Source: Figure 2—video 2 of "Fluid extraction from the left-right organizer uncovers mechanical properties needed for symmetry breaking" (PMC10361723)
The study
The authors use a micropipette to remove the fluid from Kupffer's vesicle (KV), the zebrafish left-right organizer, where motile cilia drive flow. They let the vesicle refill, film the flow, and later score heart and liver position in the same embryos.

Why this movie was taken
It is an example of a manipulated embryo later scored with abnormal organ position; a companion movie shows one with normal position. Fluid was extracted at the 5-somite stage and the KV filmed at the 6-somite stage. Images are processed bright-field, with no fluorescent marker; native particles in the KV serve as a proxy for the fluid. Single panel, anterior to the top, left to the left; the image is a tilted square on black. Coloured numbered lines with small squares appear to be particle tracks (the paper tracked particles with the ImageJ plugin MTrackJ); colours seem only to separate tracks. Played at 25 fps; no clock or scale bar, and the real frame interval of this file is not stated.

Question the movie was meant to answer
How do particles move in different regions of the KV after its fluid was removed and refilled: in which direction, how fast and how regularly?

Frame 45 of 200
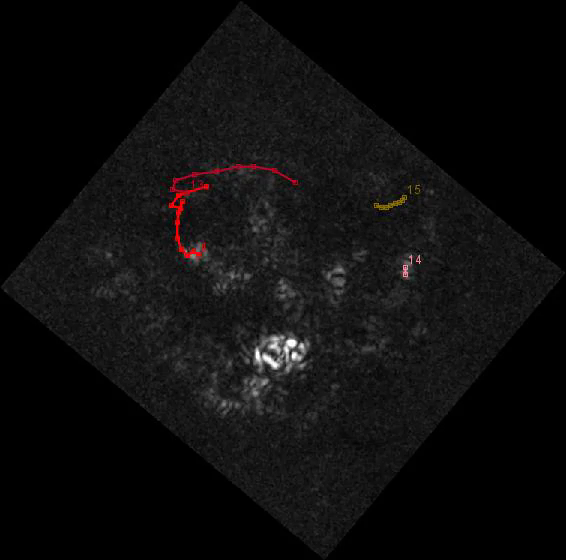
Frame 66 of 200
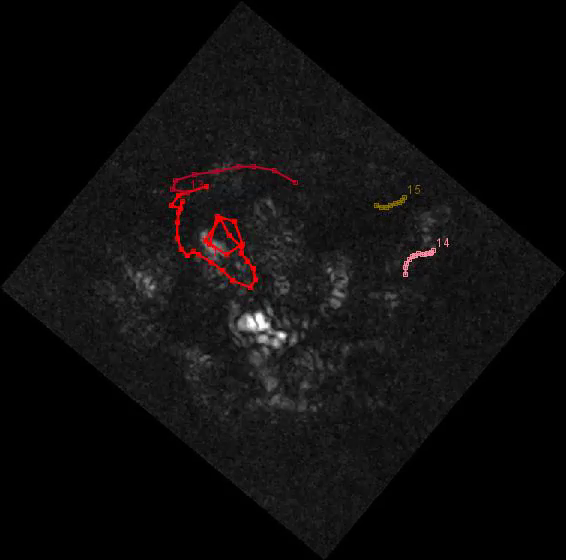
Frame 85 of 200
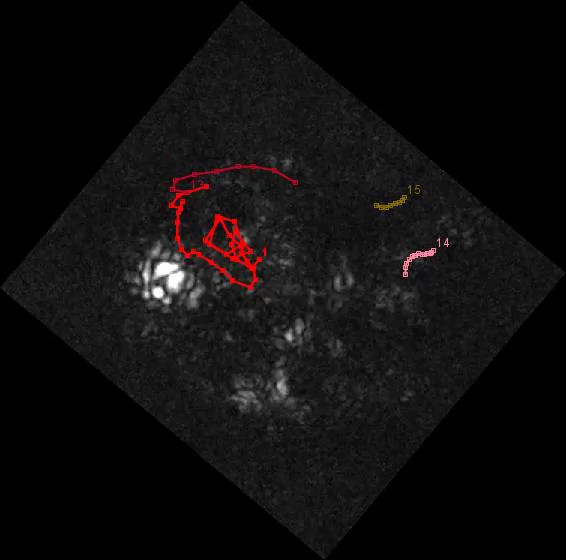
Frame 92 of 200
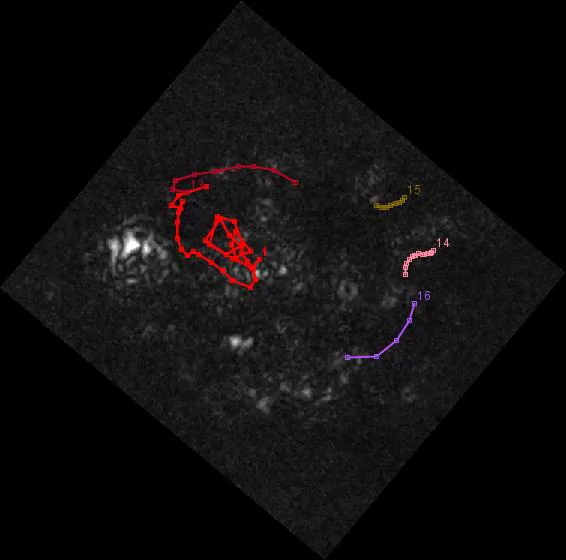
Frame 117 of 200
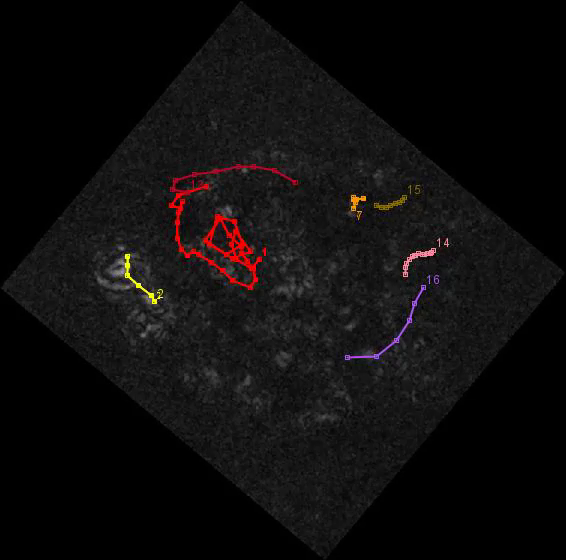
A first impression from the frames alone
Two stacked counterclockwise cells with a shear line between them, instead of one vortex. Seen: particle 1 goes leftward, then posteriorly, toward the midline and anteriorly, closing a counterclockwise path in the anterior left. The clump goes rightward across the posterior, anteriorly near the midline, leftward at mid-length and posteriorly on the left, closing another counterclockwise path behind it. Particle 1's rightward leg (about frames 42-54) and the clump's leftward leg (about 74-85) run nearly antiparallel and close together. Inference: two co-rotating cells would share such a shear line, and material could recirculate on the left while every local turn still looks 'correct'. The notes treat the loops separately as a local eddy and a confined clump. The legs were sampled at different times and possibly different depths, so this is a candidate structure only. Normal KV is usually described as one dominant vortex.

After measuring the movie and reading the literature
A clump circles only the organizer's back left
In one fish embryo whose left-right organizer was emptied and refilled, a particle clump circled only the back-left part instead of the whole organ; a second steady swirl in front of it was proposed but not established.

Two tests bear most on the proposed pair of swirls, and neither supports it. Whether the opposed motions share one depth cannot be tested in a single-plane movie. Whether the opposition persists was tested, and it does not: while track 10 moved right-posteriorly (frames 140-178), the lane behind it was not moving left.

What is seen is narrower. In this one embryo, later scored with misplaced organs, one bright clump makes one complete counterclockwise circuit of the posterior left and starts a second. It crosses the posterior, rises near the midline, returns leftward at mid-length, waits at the left, and never rounds the right side. A second particle, track 9, follows its posterior and midline legs but not its return. The posterior lane runs rightward in all three time windows.

The anterior swirl rests on one particle. Particle 1 turns left, posteriorly, right and back anteriorly, but stops about 50 px short of closing and then circles locally. Its rightward leg is antiparallel to the clump's return, about 40 px away. During that leg lane directions are mixed: the left half of the anterior lanes runs rightward, the right half leftward, and the lanes behind run leftward partly because the clump is in them. Track 10 does not close an anterior loop either; its tip continues posteriorly onto the edge of the supposed shear line. Without the clump, one of four return lanes stays clearly leftward, two weakly, and one is rightward.

The companion, manipulated but normal, shows one dominant vortex by the same methods. That is one embryo against one.

I therefore favour patchy, unsteady flow with a posterior-left loop (about 45%), then depth overlap (25%; the clump is ringed and out of focus), then two cells (20%, of which 8% at one depth). Cilia as the cause, and any link to the organ defect, are untested.

The paper calls flow roughly circular with local variations and reports slow, disoriented anterior flow in the defects group. Its outer-ring plots omit the inner half of the radius, so they neither show nor exclude this loop. The nearest paper opened, on myo1D and vangl2 mutants, reports erratic bead paths with lower angular velocity. What remains new is one refilled embryo with a clump confined to the posterior left, a modest case of a known kind.

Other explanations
1. Two stacked counterclockwise cells in projection, as proposed (20%, of which about 8% for a true shear line at one depth). For: particle 1's leg and the clump's return are antiparallel; during particle 1's leg (frames 38-56) the left half of the anterior lanes is rightward (+0.30, +0.43) while lanes 78-114 are leftward overall (-0.26, -0.40, -0.58, -0.31). Against: in that window the right half of the anterior lanes is leftward (-0.51, -0.46), the anterior values are about 1 shuffle SD or mixed, and the clump was itself in the return lanes. Track 10 does not turn back anteriorly: its tip moves from offset 23 to 71, toward and onto the edge of the supposed shear line, at frames 144-174, when the return lane is not leftward.
2. Depth overlap of one three-dimensional flow (25%). For: the clump is ringed and out of focus while particle 1 is compact; a published model gives opposite vortices at different depths for an untilted equatorial ring of cilia (PMC4980428). Against: no z data either way.
3. Clump-specific behaviour: a body about 50 px wide steered by walls or cilia (8%). For: the full loop and most of the leftward signal belong to the clump; it stalls for frames 99-125 and beyond. Against: track 9 shares two legs, offset 78 stays leftward without it over 100-185.
4. Drawing, splicing or drift artefact (2%). Repeats are regular and alike in both movies; nearly stationary ring particles exclude drift of this size.

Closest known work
Nearest: PMC5955935 (opened, passages). Same: zebrafish organizers without a clean single vortex, with aberrant bead paths, lower angular velocity and laterality defects. Differs: myo1D and vangl2 mutants, not refilled organizers. Left as new: one refilled embryo in which a clump circulates in the posterior left only.
PMC10361723 (opened): source paper; disordered anterior outer-ring directions, no interior analysis.
PMC5544429 (opened, passages): vesicles vary strongly in cilia density and local flow; flow near cilia called chaotic, citing Supatto 2008.
PMC4980428 (opened, passages): anticlockwise midplane vortex; opposite vortices at different depths in one model case.
PMC8047213 (opened, passages): altered flow maps after Pkd2 loss, no eddies in the passages read.
PMC6107537 (abstract only): no proper unidirectional flow without myo1d.
Sampaio 2014 and Supatto 2008 did not come up in the searches and were not read.

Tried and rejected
Ensemble velocimetry recovers the companion's vortex but is noisy in the anterior interior here. Envelope correlation was disturbed by the image border and finished only for the main movie. A clump-masked lane test was dropped because it lost the visibly rightward posterior lane; its z values are also inflated. Time windows replaced it, and a same-time test went against a persistent shear line. One run returned nothing. My first version gave two cells in projection 50% and used track 10 as support; a check reverses that.

